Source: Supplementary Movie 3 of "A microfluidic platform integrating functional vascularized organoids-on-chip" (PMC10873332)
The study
The authors build a microfluidic chip in which a spheroid or organoid is held in a U-shaped trap beside a serpentine channel. Human endothelial cells (HUVECs) are added in the surrounding fibrin gel, and the authors test what this and medium flow do to the tissue.

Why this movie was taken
It tests flow in chips holding a mesenchymal spheroid (human fibroblasts plus GFP-HUVECs), in the second week of culture. Green is GFP from the spheroid's HUVECs; RFP-HUVECs from the gel are not shown in the matching figure. Fluorescent polystyrene beads were injected in small numbers at low flow (0.1 µl/min). The file joins three clips: a first view, a close-up of a HUVEC vessel with 0.5 and 4.8 µm beads, and a view with one 3.2 µm bead in red. The figure legend lists only 4.8 and 0.5 µm beads. Bead colour in the earlier clips is not stated. Widefield imaging, 15 Hz by the methods. The printed clock (seconds) appears to restart between clips. Scale bar 50 µm in the first and last frames.

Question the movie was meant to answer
Where do the beads go relative to the green endothelial cells in the trap, by what paths, and how do they move?

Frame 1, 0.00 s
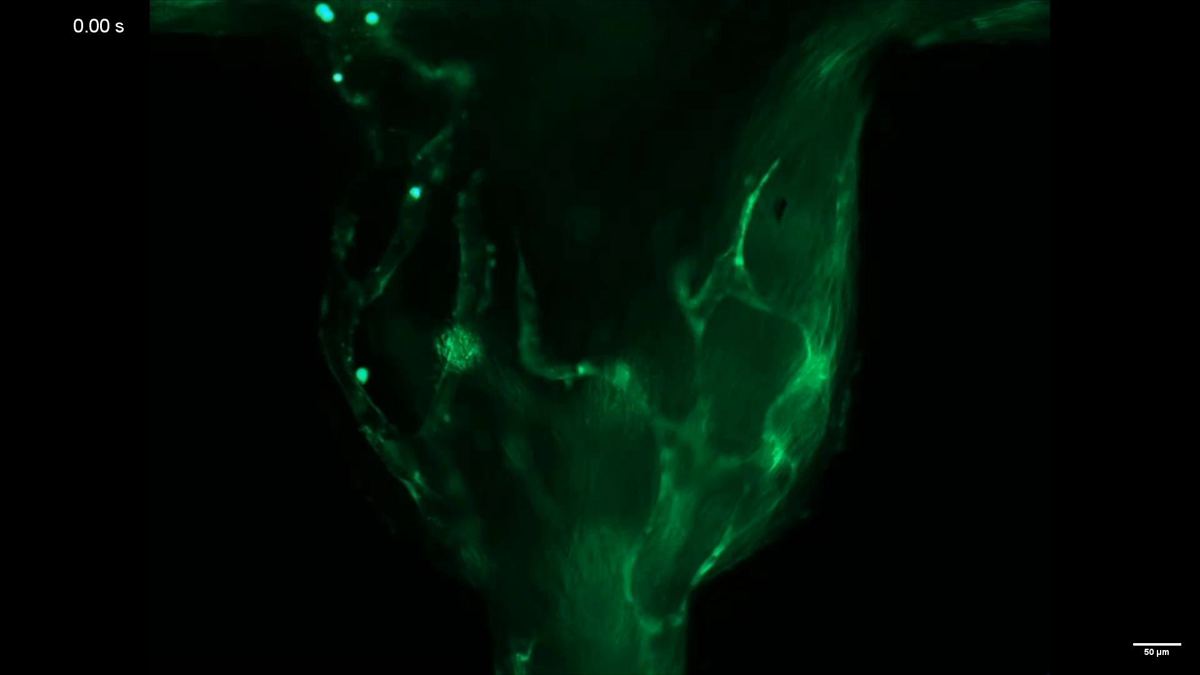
The tissue is a mesenchymal spheroid in its second week of culture, made of human fibroblasts and GFP-HUVECs and held in a U-shaped trap. In similar co-cultures, fibroblasts supply matrix and angiogenic factors, while endothelial cells join into cords, hollow out lumens and connect with neighbouring sprouts. Here, HUVECs added in the surrounding gel could link the internal network to the medium channel. A green cord alone does not prove a tube, so the beads act as surrogate blood cells: they should follow endothelial paths if open lumens exist, or lodge or spread through the matrix if not.

The GFP-HUVECs have already assembled into a branched network. On one flank they form joined strands around dim meshes roughly 100 µm or more across, presumably filled by unlabelled fibroblasts and matrix. On the other, elongated segments about 20–30 µm wide show brighter margins in places, as expected of walls around a lumen. The hazy, fibrous signal may be out-of-focus endothelium or fibroblast autofluorescence.

Compact bright spots, probably beads, sit near the wide mouth and along this second flank's segments. The speckled round body nearby could be a rounded cell or a cluster of small beads. One frame cannot show whether any spot is inside a lumen or moving.

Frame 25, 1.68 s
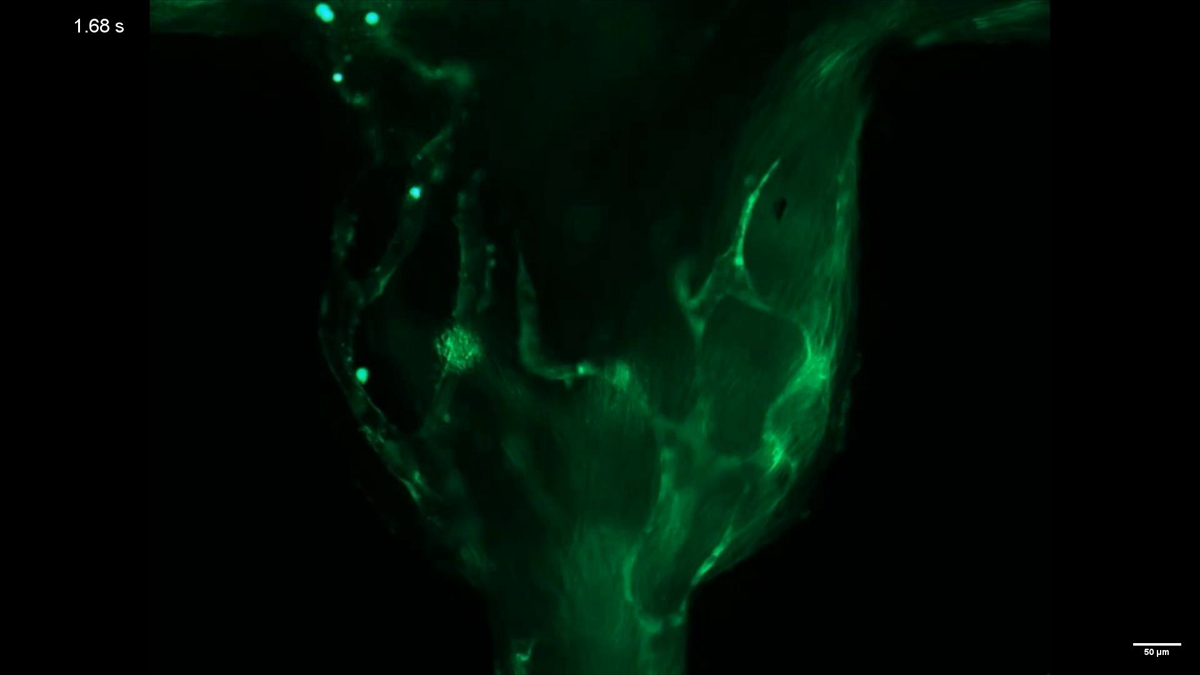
The endothelial network on the sparse flank is now carrying flow, and a bead rides it from the mouth deep into the trap. A bright particle enters at the wide mouth at about 0.2 s; its second colour component, which the GFP-HUVECs lack, marks it as a bead or small clump. It crosses a dim space without clear GFP walls at roughly 0.4 mm/s until 0.70 s, when it meets the tip of a GFP-HUVEC segment. At 0.77 s it is a streak near the junction with the outermost segment, at 0.84 s it lies between that segment's two margins, and at 0.91 s it is at the lower end. If this is one particle, it averaged about 1.8 mm/s there. A several-fold gain on entering walled segments fits pressure-driven flow squeezed into a narrower lumen, not diffusion or seepage.

From 0.98 s a glow, probably the same bead leaving focus, broadens as it crosses the trap. It reaches the opposite meshwork by 1.26 s and stays there as a faint patch through 1.68 s, so the bead probably came to rest at another depth. That flank is therefore reached by flow, but the blur cannot show whether its GFP strands conduct it. The other bright spots and the speckled body stay put.

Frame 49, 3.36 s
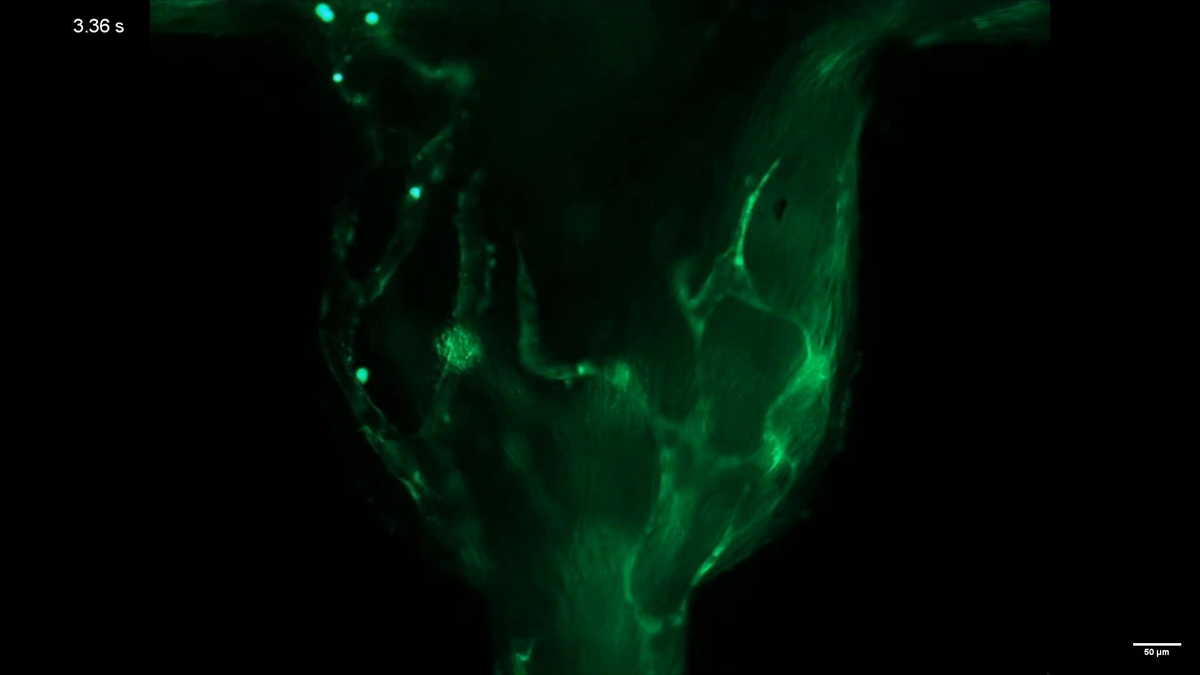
The network now holds its beads in place, and no further bead passes in this interval. With so few beads injected, that gap does not mean flow has stopped, and 0.5 µm beads could be too faint to see at this magnification.

The faint glow that reached the opposite meshwork stays at constant brightness, so the bead that probably makes it has stopped, lodged in a branch or settled at another depth. The bright spots at the mouth and along the sparse-flank segments, still probably beads, keep their positions to within about 0.1 µm. Brownian motion would shift a free 4.8 µm bead by roughly half a micrometre in this time, so they are more likely stuck to endothelium or wedged in narrow branches than resting in stagnant fluid.

The GFP-HUVEC strands show no visible widening or recoil, suggesting that any pressure changes are too small to deform them noticeably. Endothelial remodelling normally takes minutes to hours, so the network is effectively fixed plumbing here.

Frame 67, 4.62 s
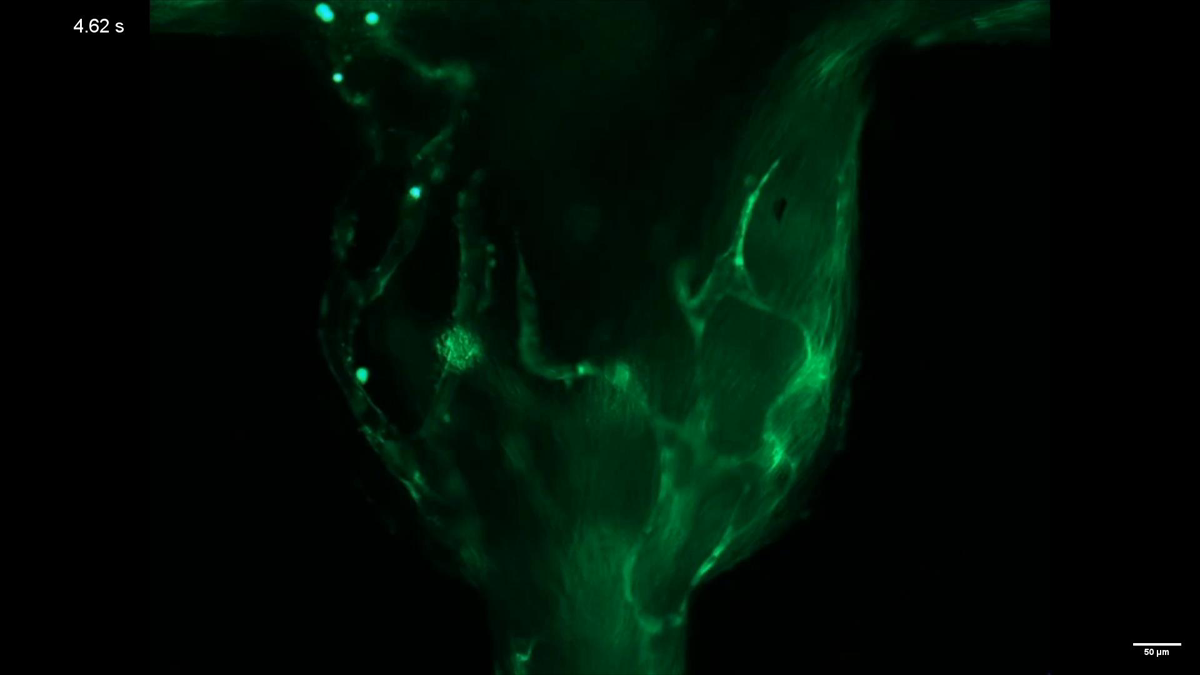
The perfused flank shows no new bead passage, and neither the GFP-HUVEC network nor the bright spots, probably beads, visibly move. This fits sparse bead delivery through a path that may still be flowing. With no moving tracer, the flow cannot be measured now.

The most informative spot is the one beside the outermost segment, where the earlier streak ran. It has stayed put throughout, even while that bead passed, so it is probably stuck to the endothelium or lying outside the lumen rather than free in that stream. Near a vessel wall, fluid moves slowly, so even weak adhesion could hold a bead there.

On the opposite flank, the strands and meshes are unchanged and the faint glow left by the earlier bead persists at the same strength. A bead carried that far and then held suggests that its route narrows, ends or turns slow at another depth. Whether the GFP-HUVEC strands seen in focus there are open remains unknown.

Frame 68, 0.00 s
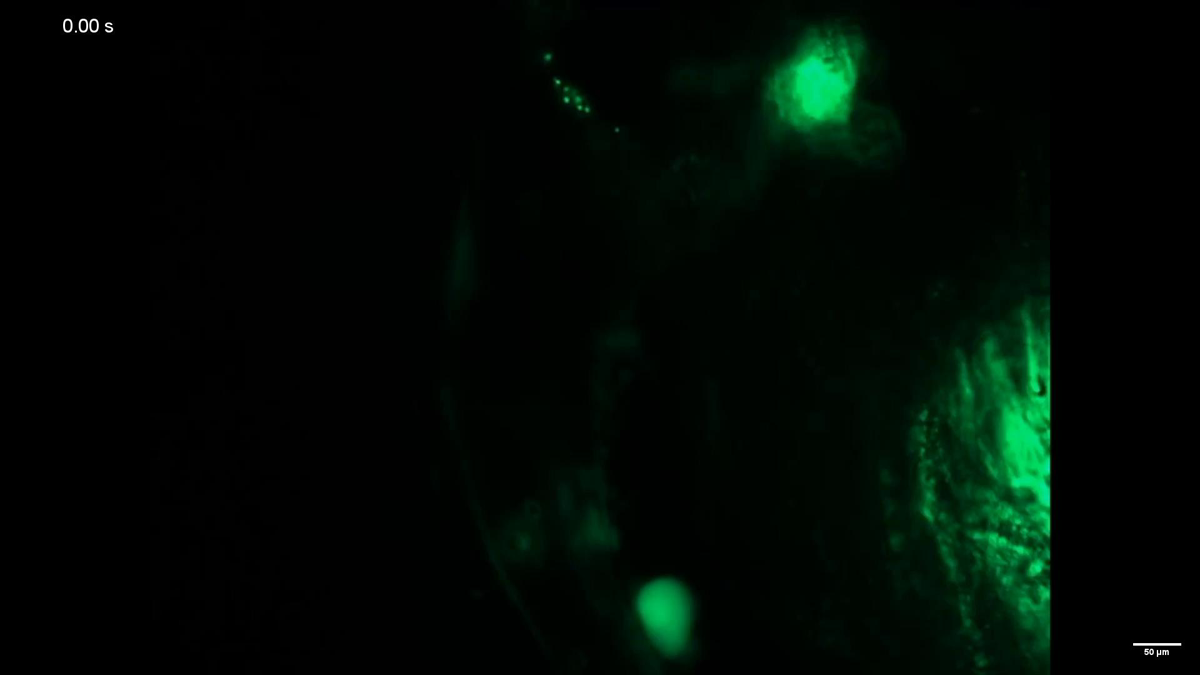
The clock has restarted on a new view, so the change from the meshwork reflects a different site, not remodelling. This is probably the HUVEC vessel close-up. A GFP-HUVEC at one edge shows streaks and fine granules, perhaps cytoskeletal bundles and vesicles, facing a dim space. A faint curved line borders the far side. Together they could be opposite walls of a lumen, though one focal plane cannot prove it.

The file of tiny, sharp puncta on the curved line's side is probably 0.5 µm beads: they carry an extra colour component that the GFP-HUVEC and its granules nearly lack, which argues against endothelial vesicles. The smooth oval body near the curved line instead has the same colour balance as the GFP-HUVEC, so it is more likely a rounded or shed endothelial cell, blurred by defocus, than a bead. By the printed bar it would be over 60 µm long, too large for either, so that bar probably does not apply here. The larger, textured bright body also matches GFP-HUVEC and may be a rounded cell or clump. Whether anything flows here awaits later frames.

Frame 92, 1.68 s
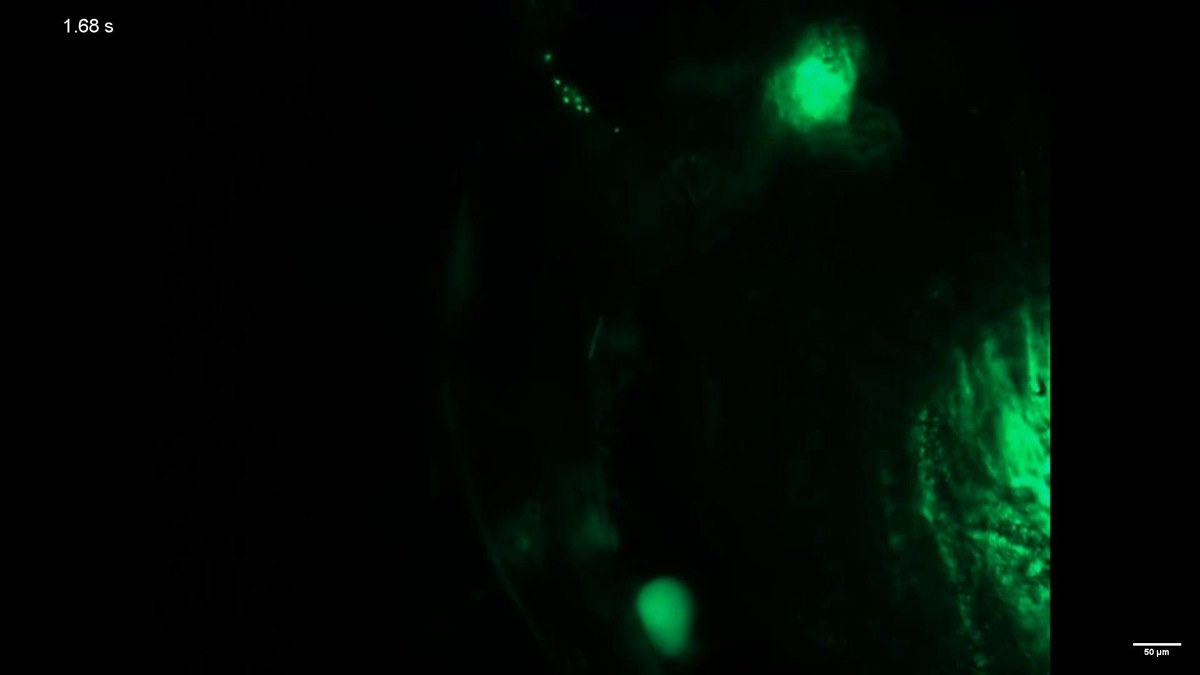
The vessel now carries beads one way, from the textured body's side, around the bend and toward the oval body, which supports reading the space inside the curved border as a lumen. One small bead runs along the curved border from 0.14 to 0.56 s. A second enters the bend at about 0.3 s and follows. At 0.42 s a brighter one streaks in, and by 0.49 s it has run lengthwise nearer the inner edge. Between those two moments it covers about three times the border bead's distance, and its streak is two to three times longer, so speed differs across the vessel, as expected if drag slows fluid near walls. A long, faint arc at 1.12 s and a streak rounding to the inner dim edge at 1.61–1.68 s follow the same bend. The doubtful scale prevents absolute speeds.

Another bead drops out of the stream beside the fine puncta: from 0.35 to 0.56 s its speed falls about tenfold, and it then creeps past them and fades by about 1.3 s. The puncta keep their arrangement, so this is probably a sheltered or near-wall pocket where beads are slowed and some are held. The oval body also stays put, as a cell attached to the wall or outside the stream would.

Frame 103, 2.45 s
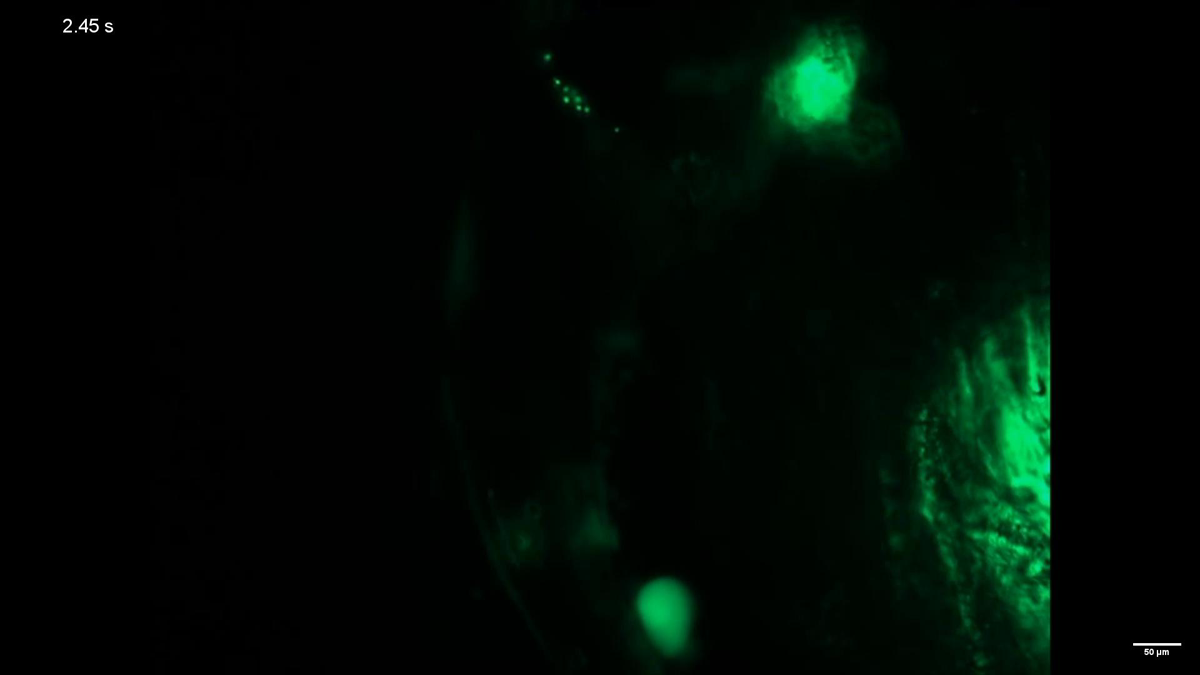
The vessel keeps carrying beads one way, and each bead changes speed along its path. The bead on the inner dim edge moves slowly from 1.75 to 1.89 s, then roughly twice as fast as it runs past the dim patch and beside the oval body, leaving by about 2.2 s. Its blur lengthens as it speeds up. Meanwhile another bead comes into focus near the curved border by 2.10 s and follows the border's bend toward the same end through 2.45 s, also speeding up. Pressure-driven flow along a curved tube would produce these paths.

Neither lane is simply the faster one: between 2.10 and 2.17 s, when both beads are in view, the inner bead covers more ground, although the border bead later matches it. Local narrowing, depth within the lumen and unsteady pumping could all contribute. Single steps alternate between long and short while the streaks do not, so the frames are probably unevenly spaced and only averages are safe.

Both tracks stay between the border and inner edge, suggesting a narrower lumen than the whole dim space I proposed. The fine puncta and oval body stay put, presumably attached or outside the stream.

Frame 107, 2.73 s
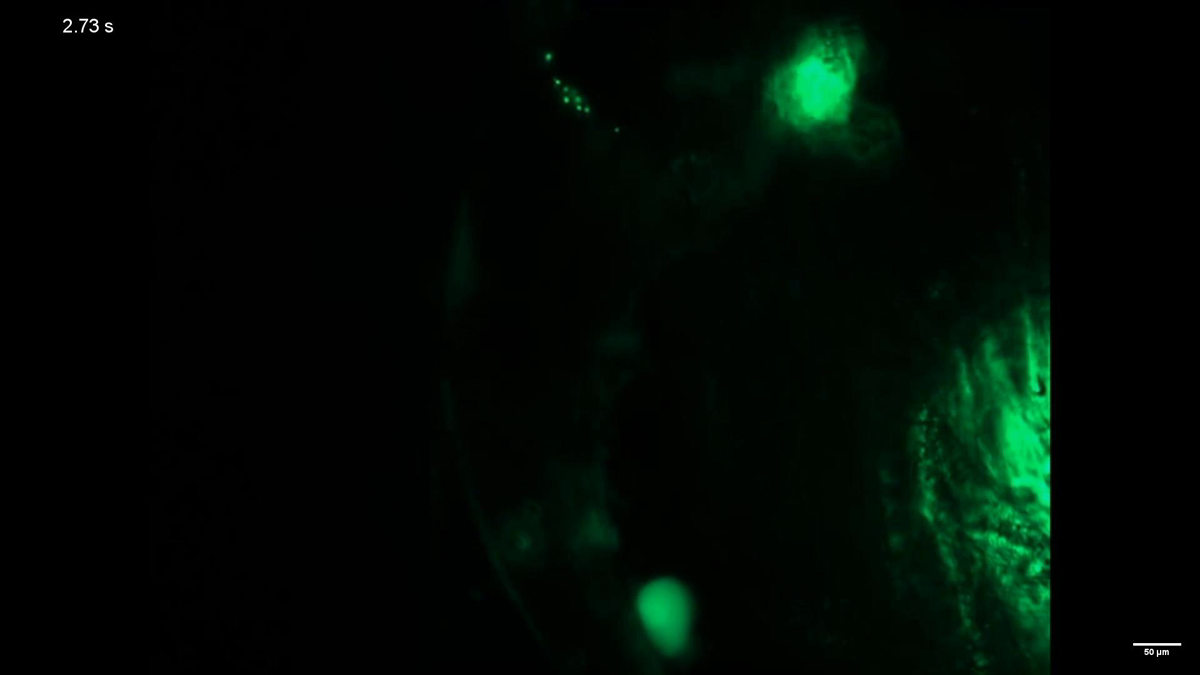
The vessel now carries one large bead, probably 4.8 µm, around its bend in about 0.2 s, showing an open lumen wide enough for such a particle to pass without lodging. At 2.52 s the bead arrives from beside the textured body. By 2.59 s it has turned lengthwise between the curved border and inner edge, at 2.66 s it leaves past the oval body, and it is gone by 2.73 s. The direction matches the earlier beads, and the curved path fits pressure-driven flow. Its core has a second colour component that the GFP-HUVECs lack, supporting a bead over a shed cell.

The trail is dimmer and broader at its start, so the bead probably rose or sank into focus there. If the trail width approximates 4.8 µm, the bead averaged at least about 0.4 mm/s; glow around the trail would make that an underestimate.

On the same scale the oval body would be roughly 9 µm long. It is somewhat wider than the trail, dimmer, and lacks the bead's second colour component, so a rounded endothelial cell fits it best. It and the fine puncta stay put, apparently held outside the fast stream.

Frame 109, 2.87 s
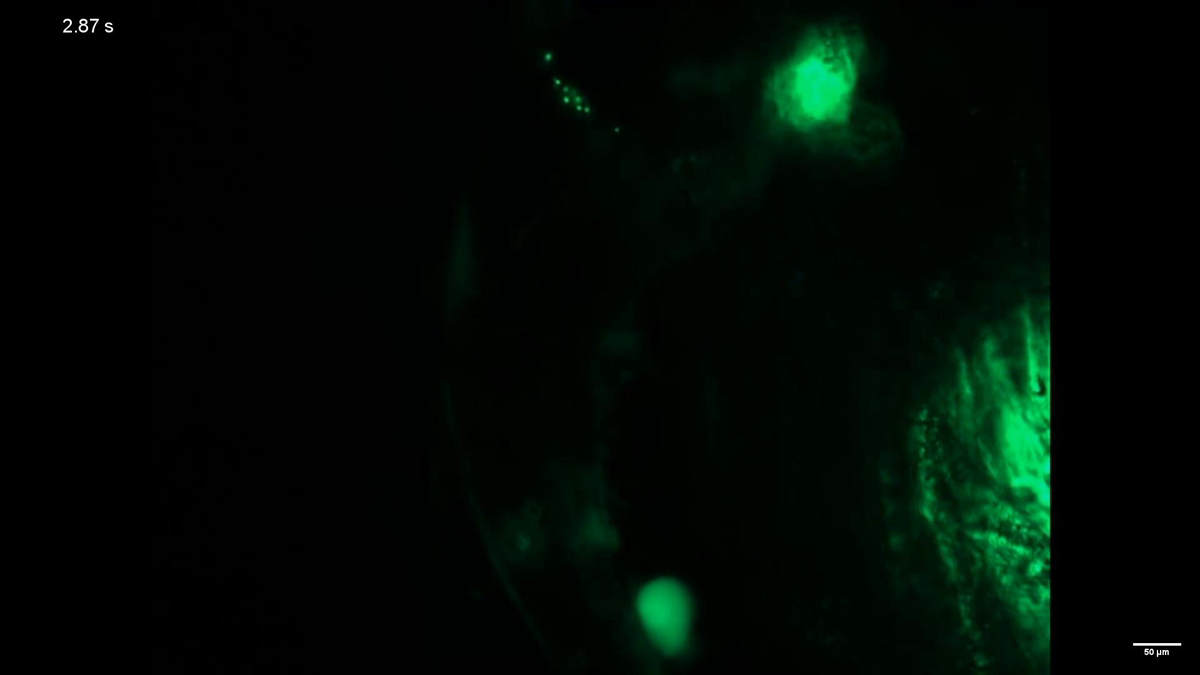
The vessel probably keeps flowing after the large bead has left, because a much fainter particle seems to enter the same bend. A short curved trace appears between the fine puncta and the curved border at 2.80 s. By 2.87 s a fainter trace lies a little farther along the bend, toward the oval body. If this is one particle, it follows the route and direction of the earlier beads, but its displacement suggests roughly a third of the large bead's speed. It is barely above background, so both link and speed are tentative.

The trace seems to share the second colour component seen in the large bead, favouring a bead over endothelial debris. It may be a 0.5 µm bead or a larger one out of focus. Slower travel would fit a streamline nearer the wall, where drag holds fluid back, although a general drop in flow is also possible.

The fine puncta, just upstream of the trace, do not shift, which again fits attachment to endothelium or a position outside the stream.

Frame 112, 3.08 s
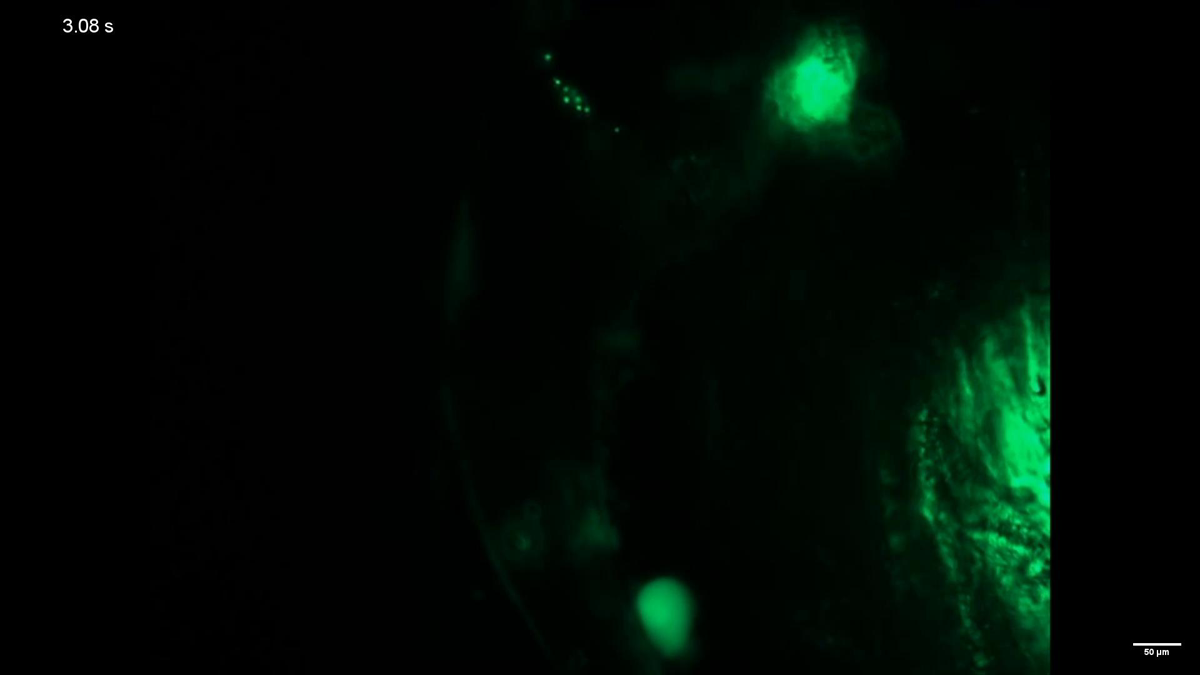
The tissue beside the bend probably has a second fast flow path, at a different depth. A broad glow rises at 2.94 s in the dim space between the vessel's inner edge and the large GFP-HUVEC, nearer the oval body's end. It is stronger and centred farther toward the textured body at 3.01 s, and has left the dim space by 3.08 s. The textured body, oval body and puncta do not brighten with it, arguing against a lamp flicker. The likeliest source is a bright bead or clump passing out of focus. If so, it ran opposite to the earlier beads, as a separate or looping branch would allow, but two diffuse glows cannot establish direction.

The large GFP-HUVEC beyond the dim space stays about 8% brighter once the glow has passed. The particle may therefore have come to rest, defocused, near that cell.

The glow briefly reveals lengthwise and wavy striations, probably matrix, fibroblasts or dim endothelium scattering the light. This dim space is therefore probably tissue-filled, at least at some depth, supporting the narrower lumen. In the bend, no new bead is evident and the faint trace cannot be followed, so its suggested slow passage remains unconfirmed.

